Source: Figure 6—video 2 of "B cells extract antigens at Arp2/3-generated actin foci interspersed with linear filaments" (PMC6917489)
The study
The authors image F-actin in primary mouse B cells and human Ramos B cells touching antigen-loaded plasma membrane sheets, and perturb actin polymerization, to study how B cells take antigen from a membrane.

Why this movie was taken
It is the vehicle (DMSO) control for cells treated with an Arp2/3 inhibitor or a formin inhibitor. A live Ramos cell expressing Lifeact sits on a sheet, made from HEK293T cells and loaded with anti-IgM F(ab')2 as surrogate antigen. The sheet is stained with the lipid dye DiI; local changes in DiI brightness are used to read deformation of the sheet, but bright structures can also be there beforehand. Lifeact reports F-actin. TIRF microscopy, so only the contact zone is seen. Left panel: DiI (grey). Middle: Lifeact (grey). Right: overlay, DiI magenta, Lifeact green. The printed clock (min:s) runs from 00:00 to 04:52. No scale bar is printed.

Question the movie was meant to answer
Does the antigen-presenting membrane under an untreated-equivalent cell change over time, in what shapes, and how does this relate to the cell's F-actin?

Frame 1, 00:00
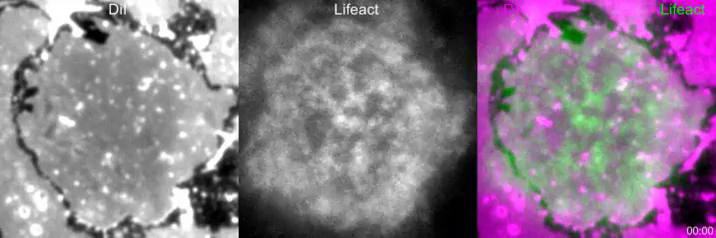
A Ramos B cell is pressed against a plasma membrane sheet torn from a HEK293T cell and loaded with anti-IgM, which binds and crosslinks its IgM B cell receptors. In B cells generally, this engagement triggers signalling that reorganises cortical actin: Arp2/3 nucleates branched networks and foci, while formins build unbranched filaments. Together with myosin, these networks are thought to help pull antigen off the presenting membrane for internalisation; B cells lacking myosin IIa take less antigen from such sheets (PMC5986709). This vehicle control asks whether a cell with both nucleators working deforms the sheet, and whether the deformations coincide with F-actin.

The cell has already spread, since Lifeact fills a broad contact zone. Its F-actin forms an uneven mesh, with bright patches concentrated toward the middle, actin-poor gaps between them and no sharp peripheral ring. Along one margin Lifeact extends over a narrow DiI-free crack onto stained membrane on its far side, so the cell spans breaks in the sheet, including a few small open gaps beneath it.

The sheet is mostly evenly stained, with scattered bright puncta and a few short elongated structures. These could be membrane already bent or pulled up by the cell, or vesicles and folds left from preparation; one frame cannot separate them. Only some lie near actin-rich patches, so new structures that appear or change will be the informative ones.

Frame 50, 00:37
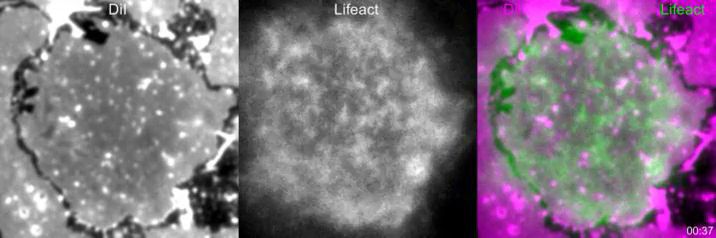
The B cell is rebuilding its contact-side actin within seconds, and two membrane structures change shape where new actin gathers. The bright central Lifeact patches disperse by about 18 s, and F-actin fills a nearby actin-poor gap, curving into a small ring-like patch that breaks up by 37 s. The ring lies against an elongated DiI bar whose outline kinks from about 9 s and becomes lobed by 37 s. DiI is saturated there, so some lobes may have been hidden at first, but the change of outline is real.

Meanwhile an actin focus builds near the opposite margin from about 18 s, over a lobed DiI patch that draws out into a short diagonal streak by about 36 s. Fast actin replacement suggests continuous filament assembly and disassembly, probably with some sliding of the network; Lifeact alone cannot separate these or show which nucleator is responsible. The overlap in time and place at both sites would fit local actin reshaping an antigen-bearing fold or tubule, but force is not measured and actin could be responding to membrane already bent.

Most DiI puncta hold their positions as actin patches come and go over them, so many are probably pre-existing or stably anchored features.

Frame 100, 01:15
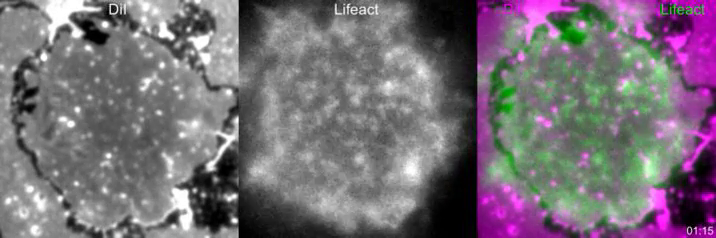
The B cell now assembles actin foci that grow and fade over tens of seconds, and two of them sit on membrane structures with different outcomes. One focus appears at about 00:55 over a branched DiI cluster, peaks near 01:06 to 01:09 and is fading by 01:15, yet the cluster keeps its hooked shape. The marginal focus weakens around 01:01 and rebuilds to a peak by about 01:12, and the streak beneath it grows a thin extension at its outer end. This would fit filament assembly pushing or pulling on an antigen-bearing fold or tubule, perhaps at a cluster of engaged receptors; actin recruited to membrane that is already bent is equally possible.

A third membrane site begins to change near the side margin. Separate spots there brighten and start to link from about 00:57, after Lifeact over them has been raised by roughly a fifth above its surroundings between 00:45 and 00:57. Weak actin could therefore have helped start this fold.

Another focus, at 00:49, fades by about 01:01 without an obvious DiI change, so an actin burst alone does not predict deformation. Most DiI puncta stay in place, and F-actin in the centre becomes a sparser field of small foci inside a somewhat brighter outer zone.

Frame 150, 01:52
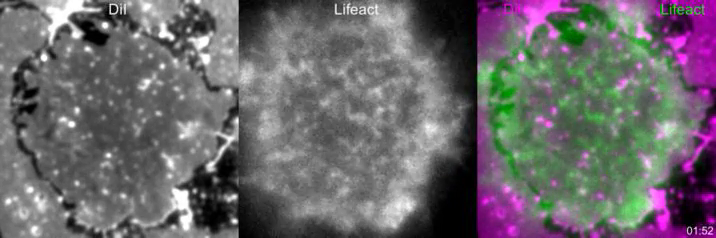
The B cell shifts its F-actin from isolated foci toward a connected network, while assembly hot spots move around the contact. The compact marginal focus disperses by about 01:27, leaving a thin actin bar along the DiI streak at about 01:39, and the streak's outer extension draws back by about 01:43. Here the membrane lengthened while actin was strong and shortened after it weakened. At 01:33 a short actin bar forms over the branched DiI cluster, so actin has returned to this site without clearly reshaping it. The bar then breaks into smaller foci, and by 01:46 to 01:52 strands in the central zone enclose actin-poor gaps. Local assembly followed by filament rearrangement, perhaps with myosin contraction, could produce this pattern.

The spots linking near the side margin join into a V-shaped fold by about 01:18 and a branched, star-like one from about 01:27. The strongest actin there builds later, from about 01:42 to 01:52. That order fits recruitment to, or reinforcement at, already deformed membrane, but the weaker actin present before the spots linked could have started it. Another actin patch grows near the contact's edge from 01:46 without clear remodelling there, and most puncta stay fixed.

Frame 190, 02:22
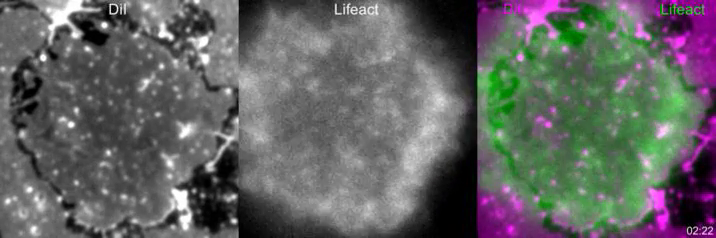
The sheet now tears open beneath one margin of the B cell, on the cracked side, while the cell gathers F-actin in a broad zone along the opposite side. A new DiI-free gap appears abruptly at about 01:53, and an older one lengthens just as abruptly at about 02:20; between two older gaps the remaining membrane narrows to a thin bridge by about 02:09. Gap edges outside the cell stay still. The cell's F-actin covers these gaps, so it may be pulling on a weak part of the sheet, although the sheet could also retract by itself and no single actin focus marks each opening.

The central strands seen at 01:52 give way to separate foci, some arranged around a small actin-poor gap by 02:16. At 02:22 Lifeact is blurred although DiI stays sharp, so the apparent loss of foci may reflect focus or a slight lift of the cortex, not disassembly.

The star-like site shows sustained overlap: actin stays strong there from 01:52 to about 02:12, and the fold becomes brighter and more compact. Actin then weakens there as another focus strengthens farther along the margin by 02:16, but the fold remains, so it no longer needs peak actin to persist. The nearby DiI streak also brightens by 02:12 to 02:22. Most puncta remain fixed, arguing against wholesale dragging of the sheet.

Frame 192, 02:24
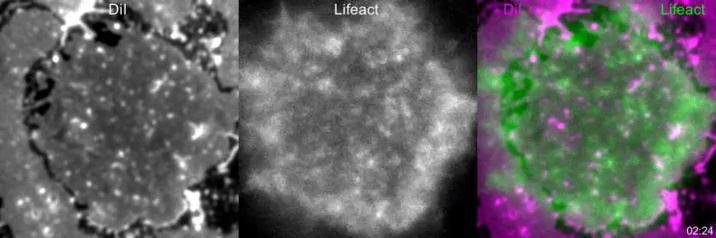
The B cell's actin network is still in place: small foci and short strands reappear across the centre only two seconds after the blurred frame, and the broad actin-rich zone along one side persists. This recovery fits a brief loss of focus at 02:22 much better than disassembly and rebuilding of the whole network. A momentary lift of the cortex is less likely but not excluded.

DiI structures beneath and outside the cell shift together with the Lifeact pattern, so the field has moved and the B cell has not dragged the membrane. Relative to its neighbours, the star-like membrane site keeps its shape, still within the actin-rich zone, as do the branched cluster and most puncta. The freshly opened gaps on the cracked side also remain open, with the thin membrane bridge still intact between them, so those openings are real changes in the sheet and not a product of the field shift. No further deformation is evident over these two seconds.

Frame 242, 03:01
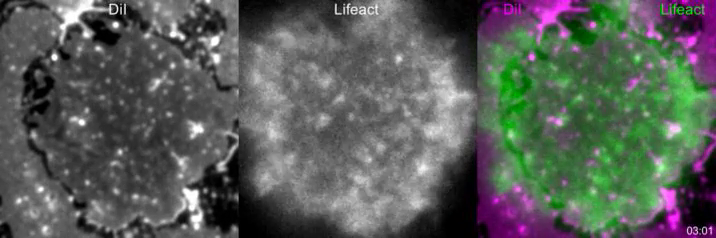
The B cell spreads its actin-rich zone around more of the contact rim while compact foci keep turning over inside. One lower-central focus is distinct from 02:36 to 02:55 beside a DiI punctum, then fades, and the punctum stays put. Another, near the upper margin, sharpens after 02:48 and is still bright at 03:01. Such lifetimes fit local bursts of filament assembly, but neither focus clearly raises a new membrane structure.

The star-like membrane site now remodels. It draws into a compact wedge by about 02:36 to 02:42, as actin over it becomes more diffuse, then turns lobed again by 03:01 after actin rebuilds there from 02:48. The fold is therefore still mobile, and returning actin may be pulling on its arms, although recruitment to the changing fold fits equally well. A second cluster, inside the contact on the opposite side, changes from separate spots to a small branched shape, with an actin patch partly overlapping it at 03:01. Most other puncta remain fixed.

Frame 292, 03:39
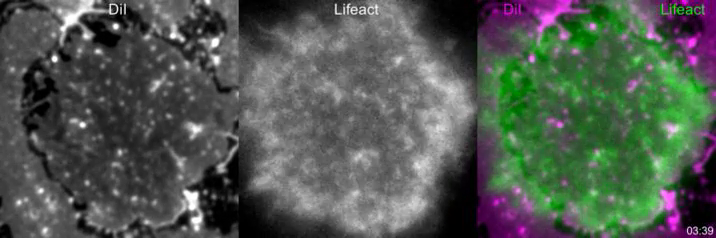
The B cell keeps a broad outer band of F-actin, about 1.3 times as bright as its centre throughout, while several central foci fade and leave a finer texture there. A pair of central foci covers an already elongated DiI punctum at about 03:09 to 03:27 and is gone by 03:33. A lower-central focus broadens until about 03:25, then becomes a short strand. The upper-margin focus behaves differently, peaking at 03:09 to 03:18 and remaining visible, so focus lifetimes vary. Continued assembly and breakdown explain this better than a net transfer of F-actin to the rim.

Actin at the star-like site peaks at about 03:12 to 03:18, just as the fold loosens into separate lobes, and has weakened by 03:39, when the fold is still strong. Actin therefore does not simply keep it gathered; it might pull the arms apart. The opposite cluster returns to separate spots as its actin patch disperses, which fits a reversible deformation, with only loose timing.

The DiI streak near the star-like site lengthens inward into a thin line from about 03:24, and an actin focus builds over its outer base by 03:39. On the cracked side, the membrane bridge still spans the widening gaps as a long, thin strand. Most puncta stay fixed.

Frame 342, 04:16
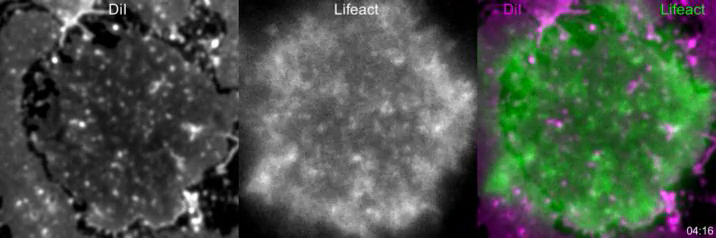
A membrane bridge snaps under the B cell while the cell rebuilds actin foci across its centre and keeps its broad outer band. The strand across the gaps kinks at about 03:45, is broken by 03:48 and collapses to a bright remnant inside the merged gap. Such recoil would fit membrane under tension, though whether the cell or the sheet supplied it is not shown.

An actin focus over the base of the thin DiI line peaks near 03:45 and disperses by about 04:00. The line is at its longest and clearest from 03:45 to 04:03, then fades by 04:16. Actin and tubule-like extension therefore coincide here, with the membrane outlasting the focus, much as expected of a pulled or pushed tubule but not proof of it. Small foci become distinct in the centre from 03:57, so the loss of central texture was a passing phase, and a large patch builds by 04:10 at the margin beyond the crack, without a clear membrane change.

At the star-like site, the fold compacts by 03:51 to 03:57, before a short actin bar becomes distinct at about 04:00. Actin stays there through 04:16, and from about 04:07 one arm of the fold begins to lengthen toward the cell's interior. Actin may thus have been recruited to the fold and then helped to extend it. Most puncta remain fixed.

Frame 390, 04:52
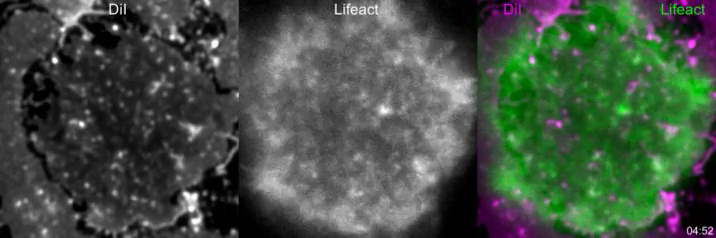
The B cell extends a new arm from the star-like fold as its actin turns over to the end. The arm lengthens toward the cell's interior, roughly doubling between 04:07 and 04:22, while F-actin at the site condenses into a compact focus. That actin spreads into a short bar by 04:28 and has dispersed by about 04:40, yet the arm persists and only begins to shorten by 04:52. This is the clearest case of deformation coinciding with an actin burst, and it fits actin driving the extension of membrane that then has its own stability; recruitment to an arm pulled by something else is not excluded.

A focus toward the centre appears by 04:22, dims and flares again at 04:52, with no clear new DiI structure. Actin also concentrates at the side margin beside the star-like site, with short strands there, while the patch beyond the crack disperses, so assembly hot spots are still relocating.

The gaps on the cracked side, about twice their starting area, stay open and keep widening slightly beneath the cell's F-actin. Overall, this control cell shows a few branched or elongated sites remodelling, often with overlapping actin, and tearing at one margin, among mostly fixed puncta. Force direction, antigen extraction and each nucleator's role remain unresolved; the inhibitor movies address the last.

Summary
A Ramos B cell grips an anti-IgM-loaded membrane sheet through its B cell receptors. In B cells generally, that signal drives branched and unbranched actin assembly, which with myosin can pull on antigen-bearing membrane. Here the cell had already spread at 00:00, with F-actin in uneven central patches. Within about 25 s the outer contact became brighter than the centre, reaching about 1.3 times by 02:15 and staying there. Inside it, foci mostly rose and faded within tens of seconds, linked briefly into strands near 01:52 and thinned out around 03:30 before returning by 04:16; one near the upper margin lasted over a minute. The sheet responded at a few places. Spots near one side margin linked from about 00:57 into a star-like fold by 01:27, which alternated between wedge and branched forms and extended a long arm at 04:07 to 04:22. A nearby streak lengthened and shortened repeatedly. At the opposite margin the sheet tore at about 01:53 and 02:20, and a bridge across the gaps snapped at about 03:47. Most puncta stayed put.

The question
Partly answered. The presenting membrane does change under this control cell: as branched folds, wedges, thin lines that could be tubules, and opening gaps. Changes are stronger beneath the cell than in the sheet outside. Actin often coincides with them: the streak forms under a focus at 00:18 to 00:36, extends as the focus peaks near 01:12 and lengthens again around 03:45, and the star-like arm extends under an actin focus. The rule is not strict. The branched cluster kept its shape through strong bursts, the star-like fold compacted at 03:51 before a distinct actin bar at 04:00, and Lifeact at puncta overall was only a few per cent above its surroundings. About 88% of puncta persist from one minute to the next. The relation is therefore local and intermittent. Causation, force direction and antigen uptake are not shown; DiI dims to about a third under the cell, probably by bleaching, and is saturated in its brightest structures early on, which limits intensity comparisons.

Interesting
1. The star-like fold outlasts its actin bursts, and its late arm extends during one. Antigen–receptor clusters, membrane adhesion or curvature-binding proteins might stabilise it. I am fairly sure of the timing and persistence, unsure of the cause. Imaging labelled antigen with Lifeact, then acutely depolymerising actin, would test whether the fold relaxes.

2. The gaps at the margin opposite the star-like site roughly double in area, in abrupt steps, while gap edges outside the cell hold still. The bridge between them thins, snaps and collapses. The cell, whose actin covers these gaps, may pull on a weak edge, or the sheet may retract by itself. Gaps also widen beneath the cell in the formin-inhibitor movie, so full formin activity may not be needed, though that is one cell. Confidence is high for opening, low for force. Cell-free sheets and myosin inhibition would help.

3. F-actin becomes brighter in the outer contact early and stays so, while the centre keeps remaking foci. This could reflect a balance of assembly and flow, or varying contact height. I am fairly sure of the pattern, not the mechanism. Actin speckle tracking with a B cell membrane marker could separate these.

